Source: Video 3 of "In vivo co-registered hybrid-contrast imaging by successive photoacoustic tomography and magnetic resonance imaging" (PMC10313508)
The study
The authors built an animal bed and registration software so that a living, anaesthetised mouse can be scanned by MRI and then by photoacoustic tomography (PAT), and the images overlaid.

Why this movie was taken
It follows an injected dye, indocyanine green (ICG), in a nude mouse carrying a 4T1 mammary tumor, day 21. T2 MRI was taken first; ICG (200 µl, 0.05 µg/µl) was then given intravenously and PAT repeated every 5 min for 40 min. The large left panel, "Volume", is a 3D overlay of the tumor: MRI anatomy (grey), ICG (green), deoxyhemoglobin Hb (blue) and oxyhemoglobin HbO2 (red), the last three unmixed from multi-wavelength PAT. Three small right panels show XY (axial), XZ and YZ views, in green only, presumably ICG; whether they are sections or projections is not stated. The clock is printed on top, 0 to 40 min; whether 0 min is just before or just after injection is unclear. No scale bar is visible.

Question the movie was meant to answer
Where is ICG in the tumor over time after injection, relative to the anatomy and hemoglobin signals?

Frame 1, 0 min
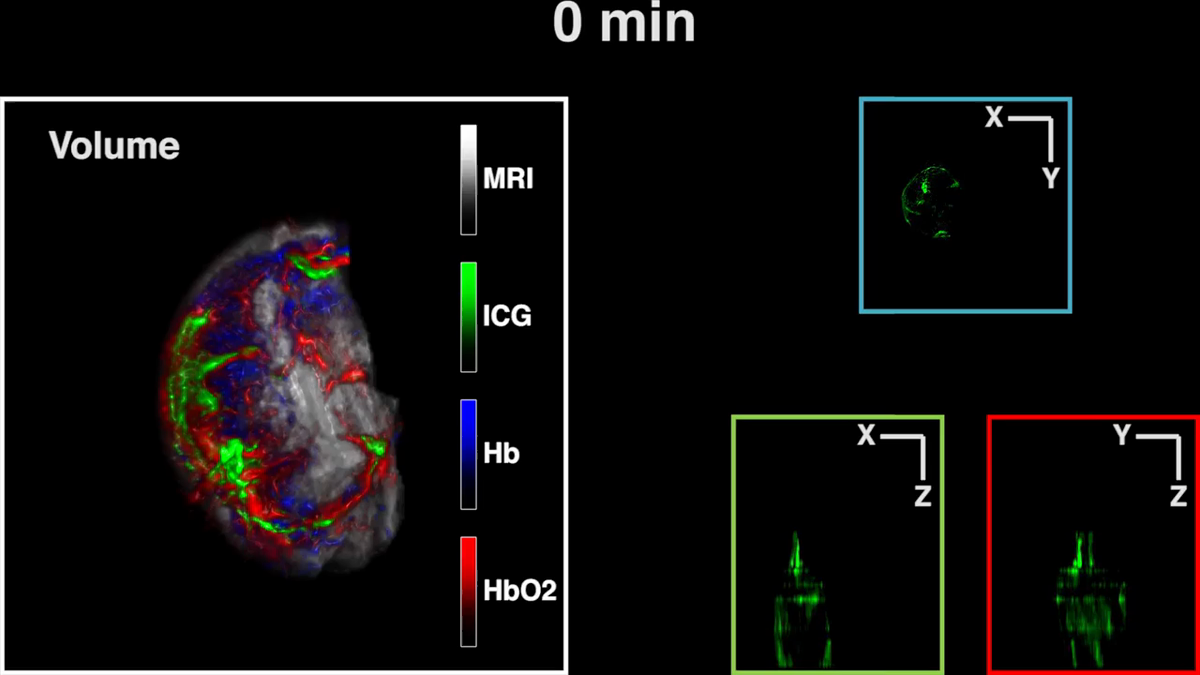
The living system here is a 4T1 mammary tumor at day 21, fed by the nude mouse's circulation. In other studies, 4T1 tumors grow fast, recruit tortuous, leaky vessels mostly at their margin, and often leave a hypoxic or necrotic core. Injected ICG binds plasma proteins, chiefly albumin, so it first marks perfused blood; the liver then takes it up and excretes it into bile, typically clearing most of it from mouse blood within minutes. Dye that leaks through tumor endothelium can stay longer in the interstitium, where lymphatic drainage is often poor. The experiment therefore asks where dye arrives, and whether it washes out or is retained.

At 0 min the tumor's ICG channel already follows branching, vessel-like tracks along one flank and around the lower rim, often beside HbO2-rich vessels, with a dense patch where several tracks meet. Patchy Hb signal, reporting deoxygenated blood, lies mainly between the rim and the central tissue. That center shows MRI contrast but little ICG or hemoglobin, which may mean poor perfusion or necrosis, though light loss with depth could also contribute. If this scan followed injection, the pattern fits dye still largely inside vessels; if it preceded injection, the signal must be unmixing error from blood.

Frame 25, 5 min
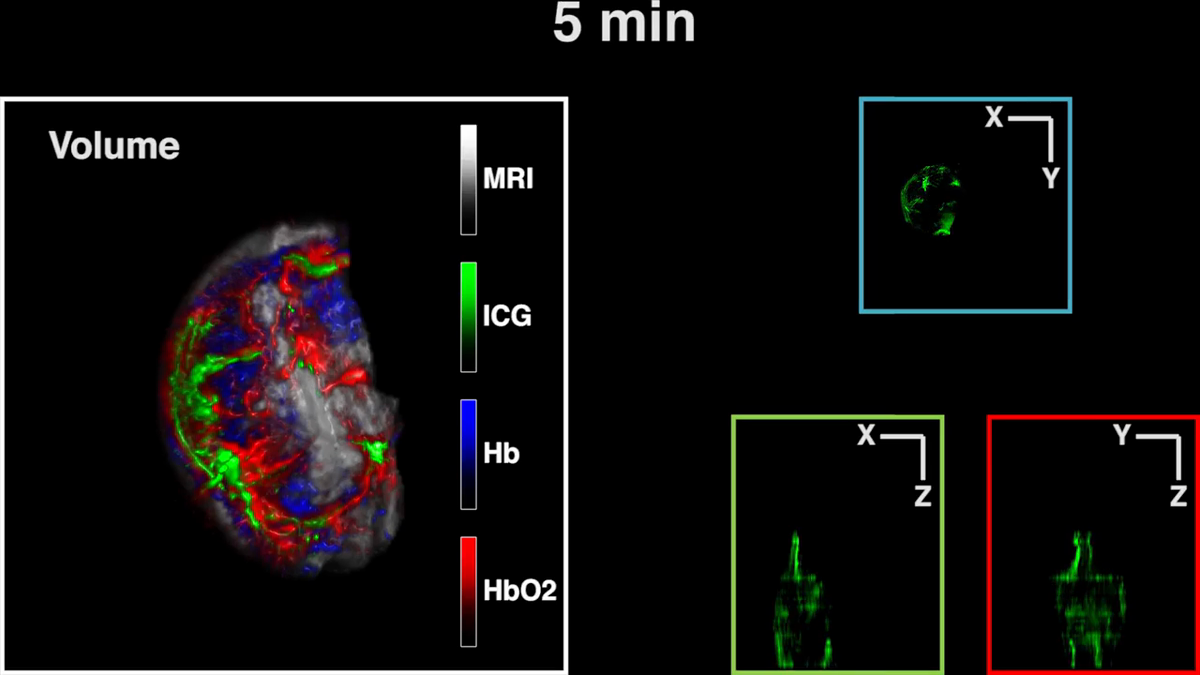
The tumor's ICG still lies mostly along its peripheral vessels, so 5 min adds little sign of dye spreading into the center. The flank tracks keep their branching course, with fuller signal in the inward branch and nearby cluster, and the dense patch now continues as a stronger track toward the lower rim. Along the bottom of that rim, ICG breaks into short segments while HbO2 remains. A few small ICG spots appear beside the HbO2-rich vessels near the center, possibly slower-perfused branches or early leakage. One new broad ICG patch appears in the axial view, just inside the upper-rim streak, where 0 min had almost none. The overlay shows strengthening Hb and no ICG there, so this could be dye pooling out of sight in that view or Hb misassigned as ICG.

The hemoglobin signals rise more than ICG in the overlay: HbO2 by about 40%, especially beside the dense patch and near the center, and Hb by about 30%, in the upper inner region and a focus near the lower center. This could reflect shifting blood volume or oxygenation under anaesthesia, but crosstalk in spectral unmixing could also contribute. Total ICG rises only about 20% in the overlay. Because its main pattern was already present at 0 min, either that scan followed injection or part of this signal is misassigned blood.

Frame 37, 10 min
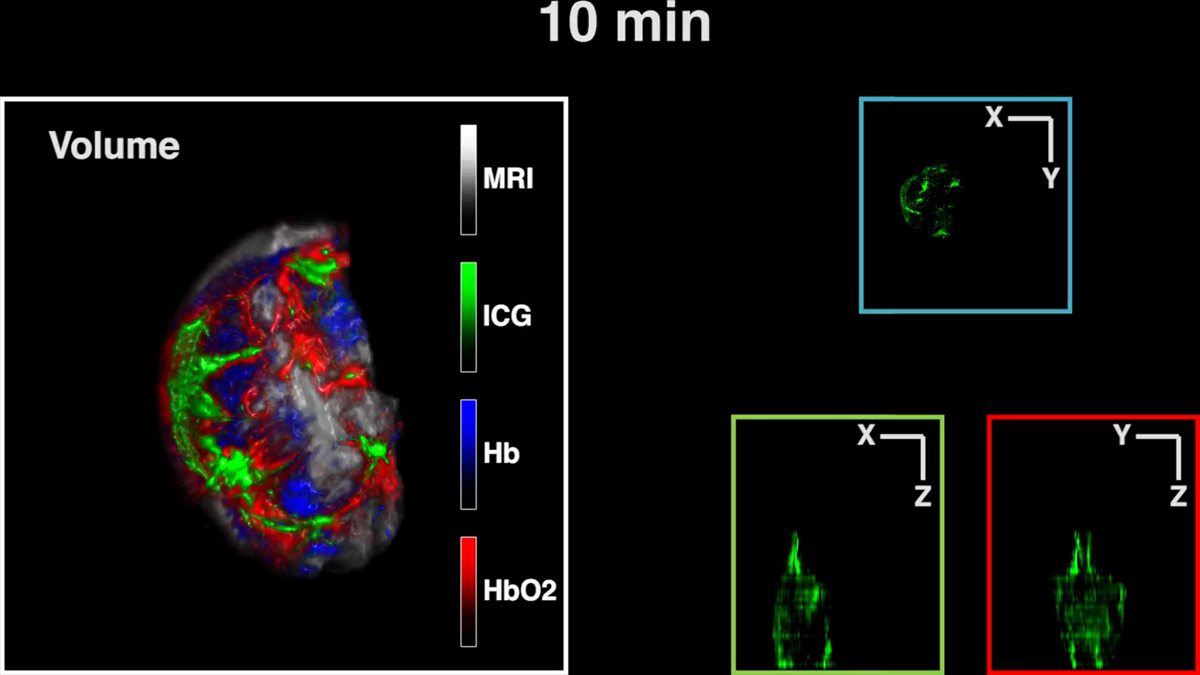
The tumor's peripheral ICG territory is filling in while its center stays nearly free of dye. Along the flank, ICG that followed separate tracks now forms an almost continuous layer, the inward branch and dense patch broaden, and the streak at the upper rim widens. Total displayed ICG in the overlay rises by about half while total HbO2 is nearly flat, so the gain is not a brightening shared by all channels. Spread between tracks, rather than brightening of the tracks alone, fits albumin-bound dye leaking through permeable tumor endothelium into nearby interstitium. Late filling of small, slow vessels could look the same, and ICG-specific scaling or unmixing could exaggerate it.

The change is uneven: the track running from the dense patch toward the lower rim has shrunk, and the 5 min axial patch inside the upper rim fades to a faint haze, too brief for stably trapped dye. ICG along the bottom rim is continuous again, so its break at 5 min was probably fluctuation rather than washout.

Hb strengthens further in the focus beside the lower center and replaces some HbO2 in the zone between flank and center, perhaps from local deoxygenation or pooled blood. Peripheral retention now looks more plausible, but is not yet proven.

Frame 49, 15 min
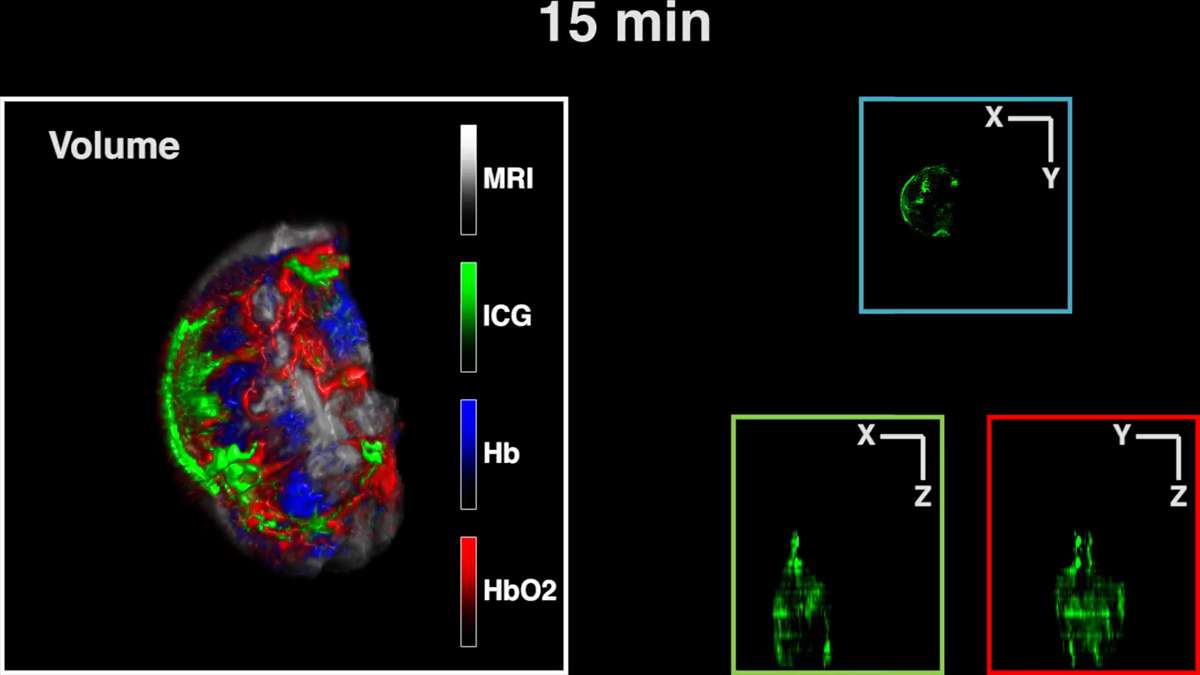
The tumor gains ICG overall, about a quarter more than at 10 min in the overlay, while losing it from some inner vessels. Most of the gain is along the flank, and the dense patch also brightens. A bright, nearly continuous band now lines the outer flank, where HbO2 dominated at 10 min, and the axial view shows a matching thin arc. A net rise while the liver should be lowering plasma dye favors dye entering tissue faster than it leaves, though ICG-specific display or unmixing could contribute.

The inward branch goes against this: it has lost most of its ICG but keeps HbO2, as expected if blood still fills the vessel while plasma dye falls. Its broadening at 10 min may therefore not have been lasting leakage. The margin band may be dye collecting in leaky peritumoral tissue or overlying skin, but surface light effects or unmixing could sharpen such an edge. The dense patch takes the form of lobed, partly hollow clusters, perhaps dye outside vessels, though this frame cannot show that. ICG along the bottom rim fragments again, so that segment remains unreliable.

Hb edges up in its existing regions, and the center still lacks appreciable ICG. Local washout and peripheral uptake may now coexist.

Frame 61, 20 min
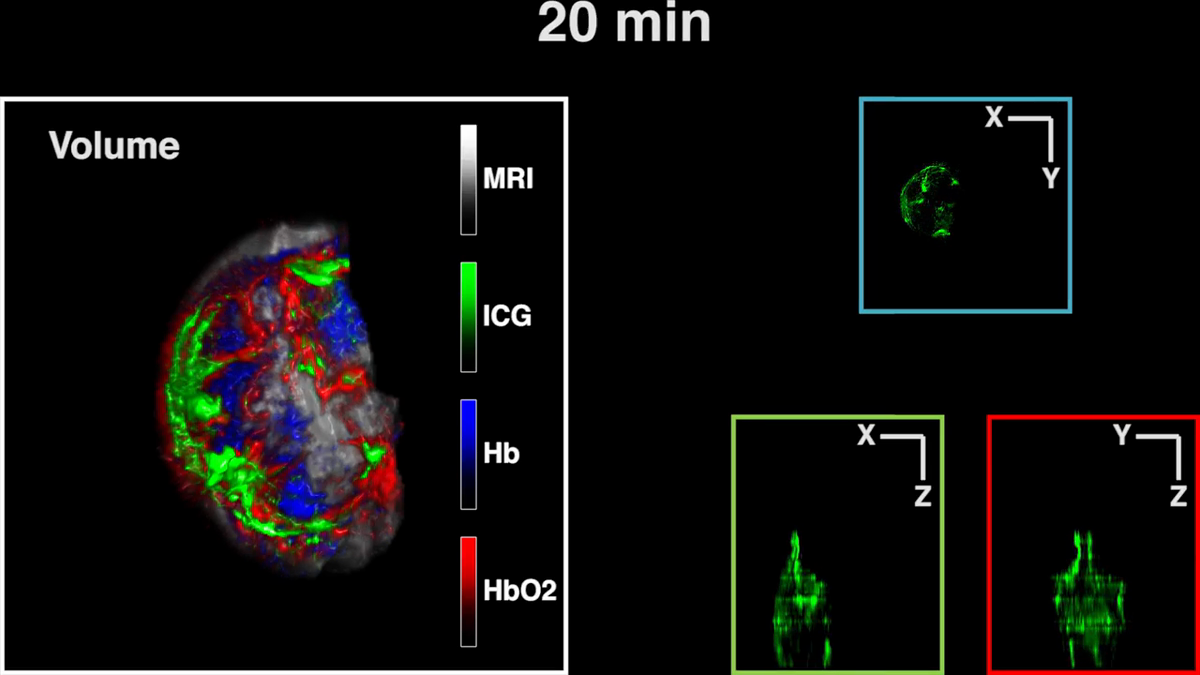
The tumor's ICG keeps rising at 20 min, about 15% above 15 min in the overlay, but its distribution within the vascular periphery shifts again. The bright outer band splits into thinner, roughly parallel strands with HbO2 back along their outer side, and the axial arc breaks up too. Dye trapped in tissue should not disperse this fast, so the 15 min band was probably not stable interstitial or skin retention; altered surface signal or unmixing is likelier. The flank as a whole keeps its signal, so ICG there has moved or been reassigned rather than washed out.

The dense patch has filled its gaps and rejoins a continuous track along the lower rim, where ICG nearly triples on the patch's side, while the upper-rim streak widens. Plasma ICG should be falling after a single injection, so these gains could mean slow leakage near those vessels, but the lower rim's repeated loss and return fits varying blood flow or unmixing at least as well. The patch's persistence is the better evidence for retention.

Small ICG foci reappear within HbO2-rich vessels near the center, as at 5 min. In the zone between flank and center, Hb has now replaced nearly all HbO2, suggesting local deoxygenation or pooled blood, while other Hb regions change little. Most central tissue remains without dye, so deep penetration is still unsupported.

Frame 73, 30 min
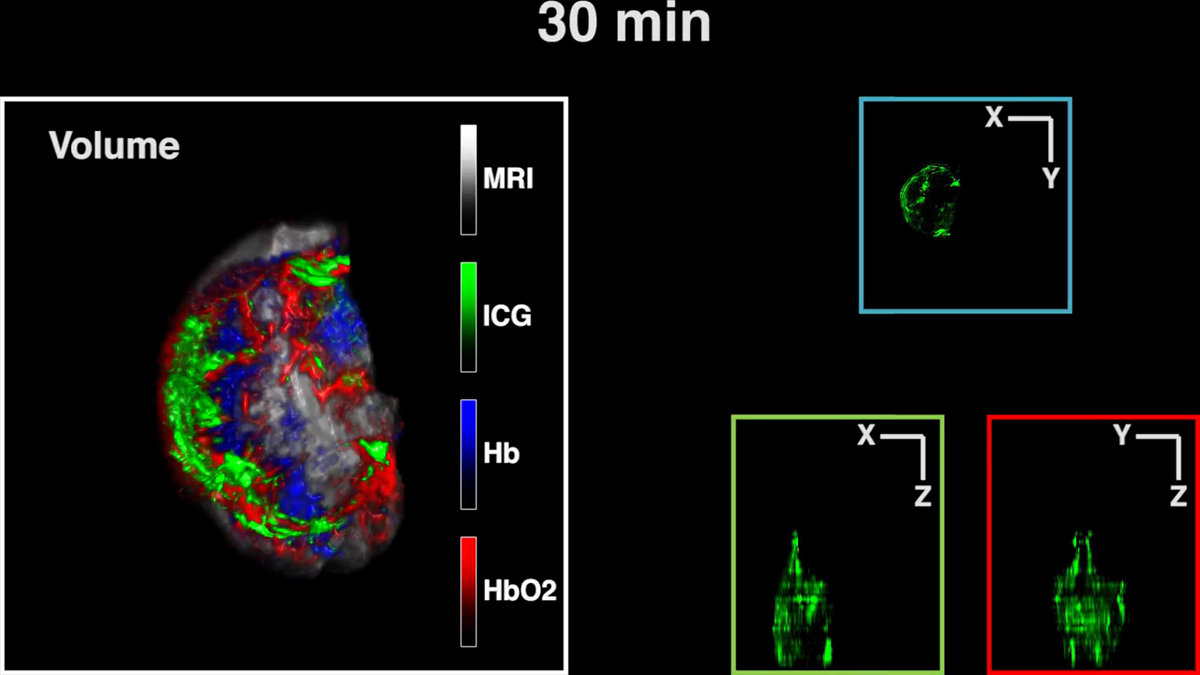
The tumor's total ICG nearly levels off at 30 min, only about 4% above 20 min in the overlay, though the flank continues to gain. The flank now carries a broad, mottled ICG layer where separate strands ran at 20 min, and ICG partly returns to the inward branch that had lost it at 15 min. By 30 min the liver has probably removed most plasma dye, so a diffuse layer that no longer follows single vessels fits albumin-bound ICG held in leaky peripheral tissue. The flank's total signal has not fallen since 0 min, even as its strands and outer band rearranged, which supports uptake there; the changing texture still points to varying unmixing or display. The branch's recovery weakens my reading of its 15 min loss as washout.

The dense patch shrinks and loses its link to the lower rim, where HbO2 now fills the gap. That fits dye leaving a vessel that still carries blood, and it weakens my 20 min view that the patch was the better evidence for retention. The lower-rim and upper-rim ICG persists but splits into strands, while the focus beside HbO2 on the opposite margin remains and brightens.

Most Hb regions stay similar, though Hb recedes between flank and center. The center remains nearly dye-free, so late retention, if real, is peripheral.

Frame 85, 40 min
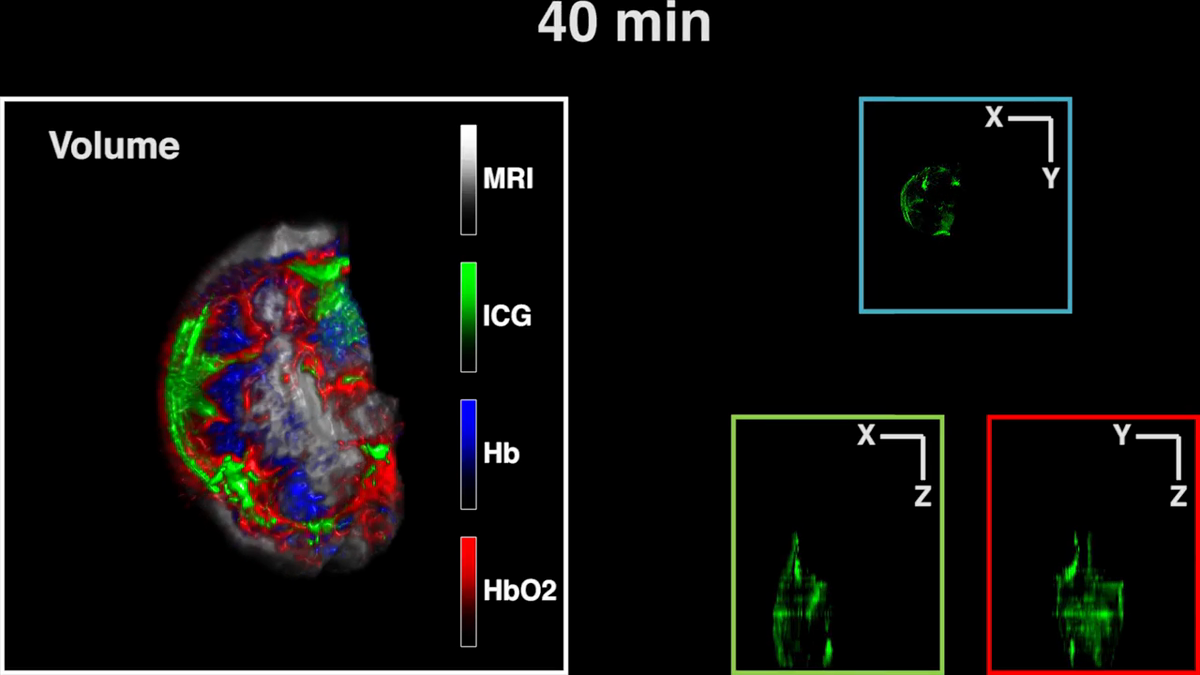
By 40 min, the tumor's ICG falls for the first time, by about a quarter in both the overlay and the axial view, although it stays roughly twice its 0 min level. The loss is widespread: lower-rim strands shrink to a few foci, and the flank, dense patch, upper-rim streak and opposite focus all lose signal. HbO2 fills the lower-rim gaps, which fits dye clearing from vessels or tissue that still carry blood. The flank's mottled layer contracts to a smoother outer band with inward wedges, exposing HbO2 and Hb beside it; some dye there may be retained, but not all of it is held.

Against this trend, ICG now speckles the Hb-rich region below the upper-rim streak, which has merged into a wedge. The territory is new in the overlay only: the axial view showed a stronger patch there at 5 min and a faint haze since, so this is a return rather than first entry. Slow seepage into poorly drained tissue is possible, but Hb drops as ICG rises and the two absorb at overlapping near-infrared wavelengths, so unmixing crosstalk is a serious alternative.

The center remains nearly dye-free. Overall, the movie supports a net peripheral ICG gain to 30 min and partial loss by 40 min, with patchy local fluctuation and no deep penetration.

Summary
A 4T1 tumor draws blood from the mouse's circulation, and ICG, carried mainly on albumin, should mark perfused vessels until the liver clears it or it leaks through permeable endothelium. At 0 min the ICG channel already follows branching tracks along one flank and the lower rim, beside HbO2-rich vessels, with Hb further inward and a center nearly free of dye. Total displayed ICG in the overlay then rises at every scan, to about 2.7 times its 0 min level at 30 min, and falls by about a quarter at 40 min; the smaller views follow the same broad course. By 10 min ICG fills the spaces between flank tracks, as early leakage or filling of small vessels would. A sharp outer band appears at 15 min and splits by 20 min, too quickly for stably trapped dye, although the whole flank keeps gaining signal to 30 min. By 40 min most peripheral sites lose ICG, the lower rim most clearly, while speckles appear in an Hb-rich region. The broad rise and fall fits slow leakage followed by partial clearance; local fluctuations probably mix dye movement, blood flow and unmixing error.

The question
The movie answers it partly. ICG lies mainly in the tumor's periphery at every time shown: along the flank, the lower and upper rims and a focus on the opposite margin, usually beside or between HbO2-rich vessels and outside most Hb regions. The MRI-bright center stays nearly dye-free (0 through 40 min). The exception is the Hb-rich region below the upper rim, marked in the axial view at 5 min and in both views at 40 min. Over time, peripheral ICG rises to 20–30 min and has begun to fall by 40 min. HbO2 stays nearly level after 5 min, so this is not a gain shared by all channels, but ICG-specific display or unmixing changes cannot be excluded. Signal at 0 min leaves the baseline uncertain, and neither vessel leakage nor deep exclusion can be separated from unmixing error and light loss.

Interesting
1. Tumor ICG is still rising at 20 min and highest at 30 min. In a mouse lung-carcinoma allograft imaged by photoacoustics at higher dye concentrations, it peaked within about 30 s and then declined [PMC5909364]; modeling of pancreatic xenografts predicts leakage building over many minutes [PMC10344470]. Slow leakage outlasting plasma clearance is plausible. I am moderately sure of the displayed rise, less of the cause. Blood sampling for ICG, repeated preinjection scans and ICG fluorescence with CD31 staining would test it.

2. The Hb-rich region below the upper rim gains an axial ICG patch at 5 min, which fades to haze by 10 min and strengthens at 40 min, when the overlay also shows it and Hb there drops. Slow seepage is possible, but the on-off course and exchange with Hb favor unmixing error. I have low confidence in dye entry. A saline-injected control and ICG fluorescence in sections would separate these.

3. Hemoglobin signals shift as well. A compact Hb focus beside the lower center is faint at 0 min, strong at 10 min and persists to 40 min. Hb also replaces HbO2 between flank and center by 20 min, then partly recedes, while HbO2 rises near the center by 5 min and stays extensive at the opposite margin. Pooled or deoxygenated blood, anaesthesia, or unmixing with added ICG could explain this. I am moderately sure of the signals, less of the cause. A saline-injected control with blood-oxygen monitoring, an oxygen-breathing challenge, then pimonidazole and CD31 staining would test it.

